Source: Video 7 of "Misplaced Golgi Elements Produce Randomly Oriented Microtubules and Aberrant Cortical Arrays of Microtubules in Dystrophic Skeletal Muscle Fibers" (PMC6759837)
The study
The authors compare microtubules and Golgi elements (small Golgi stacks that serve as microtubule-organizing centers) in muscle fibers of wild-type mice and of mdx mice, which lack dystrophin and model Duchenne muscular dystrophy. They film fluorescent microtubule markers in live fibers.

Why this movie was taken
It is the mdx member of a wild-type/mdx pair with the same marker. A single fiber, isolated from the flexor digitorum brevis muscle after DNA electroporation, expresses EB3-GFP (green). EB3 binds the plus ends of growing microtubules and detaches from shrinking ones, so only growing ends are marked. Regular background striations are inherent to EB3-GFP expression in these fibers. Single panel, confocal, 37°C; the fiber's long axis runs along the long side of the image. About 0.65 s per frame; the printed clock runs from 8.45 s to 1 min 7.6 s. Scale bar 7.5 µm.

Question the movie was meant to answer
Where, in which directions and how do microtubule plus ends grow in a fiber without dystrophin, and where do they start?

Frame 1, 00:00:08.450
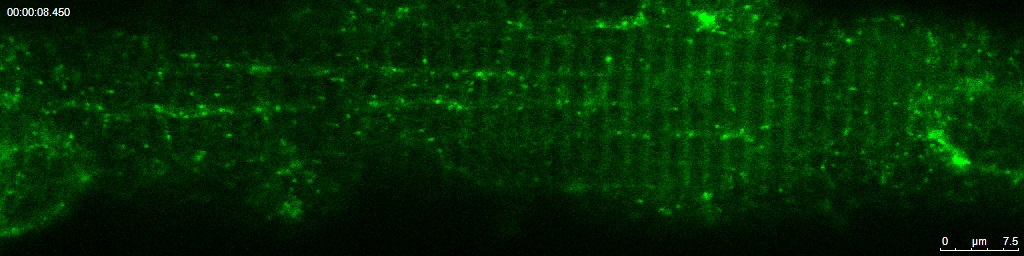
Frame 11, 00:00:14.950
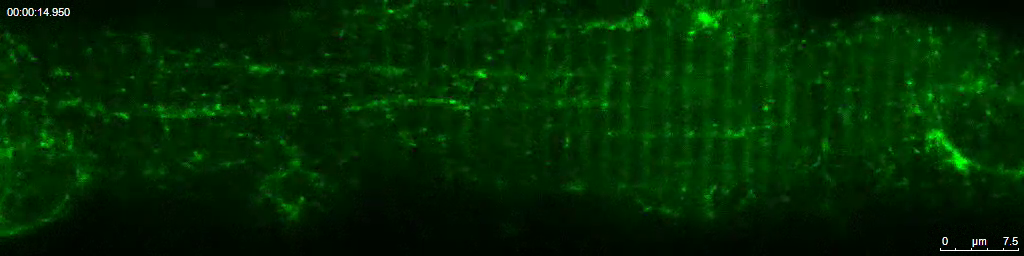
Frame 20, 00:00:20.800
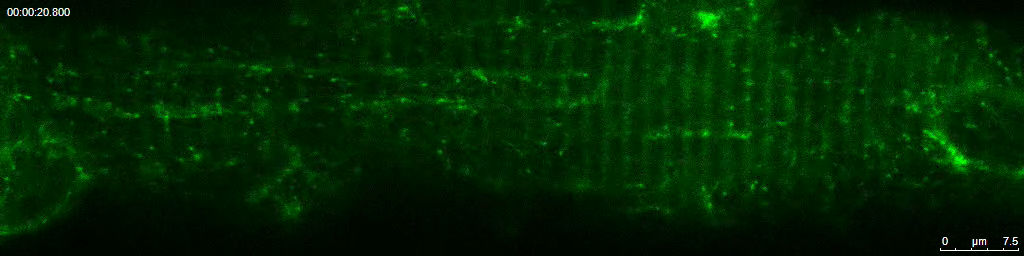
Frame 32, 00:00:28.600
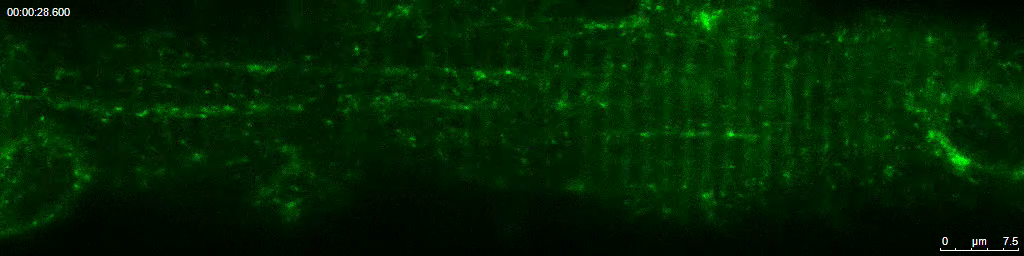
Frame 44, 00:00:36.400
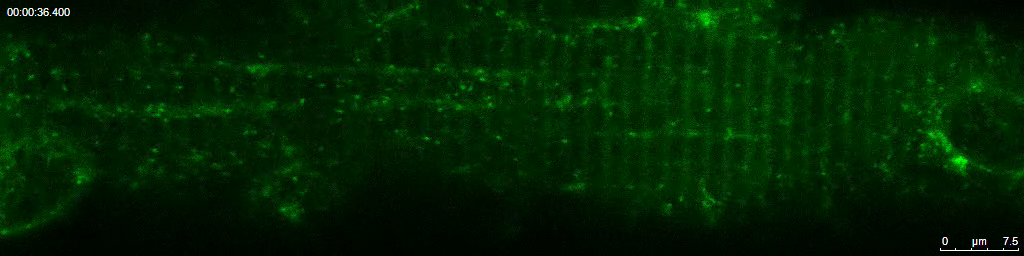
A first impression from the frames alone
Growth without dystrophin is biased along the fiber axis rather than random. From the notes' tracking, about half of the moving ends run within 30° of the axis and about a quarter within 30° of transverse. Undirected growth would put about a third in each. Known: the mdx lattice is usually described as disordered. Inference: dystrophin loss may remove transverse guidance while another system, such as existing bundles or stable microtubules, still guides longitudinal growth. Disorder may then be selective. This is one fiber, and the two tracks may dominate the count.

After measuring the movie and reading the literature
Without dystrophin, growth still favors the fiber axis
In one filmed muscle fiber lacking dystrophin, about half of the growing microtubule ends ran along the fiber and the crosswise preference of a normal fiber was missing; the paper's own angle plots already show this pattern.

Wild-type muscle has a cortical microtubule grid with longitudinal and transverse members. In mdx muscle, without dystrophin, the grid is called disordered and its growth random. The first reader noticed that growth in this mdx movie favors the fiber axis.

What could not be tested comes first: the cause. There is one EB3 fiber per genotype, imaging depth is unmatched, and stable microtubules are not labelled.

The observation holds for this fiber. Of 933 tracked ends, 52% ran within 30° of the axis and 24% within 30° of transverse. Synthetic isotropic comets came back isotropic, and transposing the movie swapped the result. The long tracks inflate the figure: they are about 70% axial, and without all hand-drawn ribbons and nuclei the share is 42% (CI 36-49%). In the left half alone the interval includes one third, so the bias there is not secure. An automatic ribbon mask leaves 45-48%.

In the wild-type partner 37% of 1848 ends were axial and 45% transverse. The firm difference is transverse growth: relative to oblique growth it is about one third of wild type in the mdx fiber, with or without ribbons. GFP-tubulin filaments point the same way in two mdx movies and one wild-type movie.

One of my readings failed. Across whole fibers the axial-to-oblique ratio is equal in the two genotypes, suggesting that only the transverse component is lost. Away from ribbons it is 1.3-1.5 times higher in mdx, and the strictest mask excludes equality. Simple loss of one direction and partial redirection toward the axis therefore both remain open. The GFP-tubulin movies do not decide it.

The proposed guide is not shown. Ends follow earlier paths about twice as often as displaced controls, but in every direction, and tracks that re-use no recent path are still half axial. Dystrophin loss, misplaced Golgi elements and tubb6 excess cannot be separated here.

The source paper already plots the pattern. Supplementary Figure 1A, computed from the Figure 2 projections that include this movie, shows an mdx EB3 curve highest at the axis and lowest near 90°, and a wild-type curve with an added 90° peak. Figure 3 repeats it in 17-18 fixed fibers per genotype. The prose nevertheless says stochastic, random and "rudderless", and the legend's "very few, if any" transverse microtubules understates the 24% seen here. Supplementary Figure 2 shows nocodazole recovery and adds no angle curve.

Verdict: real in this fiber, same direction in the other mdx movies opened, and already in the source paper's plots. The addition is a per-comet breakdown of modest interest.

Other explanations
1. Random growth, with the tracks dominating the count (0.12). Against: 42-47% axial without ribbons and nuclei, CIs above one third. For: left-half CI 32-53% includes one third.
2. Tracker, field-shape or striation artefact (0.03): isotropic comets recovered as isotropic, transposition swaps.
3. Focal plane: curvature shortens transverse runs, or depth differs between the fibers (0.2 as a sizeable contributor). Against: the interior strip keeps the bias (47%) and WT strips of similar height keep 42-50% transverse. Depth itself is untestable.
4. Transverse growth is redirected toward the axis rather than simply lost (0.3). For: off-ribbon axial:oblique is 1.3-1.5 times WT, one of three CIs excluding 1. Against: whole-fiber ratio unchanged.
5. Existing bundles or stable microtubules guide axial growth (about 0.4, cause untested). For: ribbons are 60-67% axial, and the paper notes bundling between close Golgi elements and long stable nucleus-linked microtubules. Against: path re-use excess is not specific to axial growth.
6. Tubb6 excess or regeneration, not direct loss of dystrophin guidance, removes transverse microtubules (0.3): a review states that tubb6 overexpression in WT fibers gives fewer transverse microtubules. Not testable here.
Rivals 3-6 are not mutually exclusive.

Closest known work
Nearest opened: PMC6759837 (the source). Same: angle distribution of this recording and of fixed fibers, with an axial peak in mdx and no 90° peak. Differs: no per-comet angles, no separation of the long tracks. What is left as new is only that breakdown, in one fiber per genotype.
PMC7529311 (passages read): TeDT on D2.mdx EDL fibers, disorganized; fixed filaments; its curve was not viewed.
PMC9917663 (passages read; review): tubb6 overexpression gives fewer transverse microtubules; mdx dense and disorganized; no plus-end angles.
PMC3695810 (passages read): mdx microtubules disorganized; thick longitudinal bundles in plectin/dystrophin double knockouts; different genotype, fixed.
PMC10485621 (passages read): detyrosinated arrays in mdx; no growth angles in those passages.
PMC5812717 (passages read): mdx diaphragm; no matching angle text returned.
Not available: PMC4229946 (Liu and Ralston 2014, method) and an id tried for Oddoux 2013, PMC3798246.

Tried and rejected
Equal axial:oblique ratio in both genotypes: true for the whole fiber (1.05), not upheld off ribbons (1.27-1.50), so withdrawn. Random growth hidden by dominant tracks: share falls from 52% to 42% without hand-drawn ribbons and nuclei but stays above one third overall. Artefact: transposition, frame shuffling, synthetic comets. Path re-use as the whole cause: excess similar in all directions. One-way flow: 45% of axial ends go rightward. Speed by direction in mdx: 0.138/0.136/0.137 µm/s, no difference. The tracker's WT median speed came out higher than mdx, opposite to the paper's ~10% faster mdx; the WT frame interval was not verified, so I draw nothing from it.

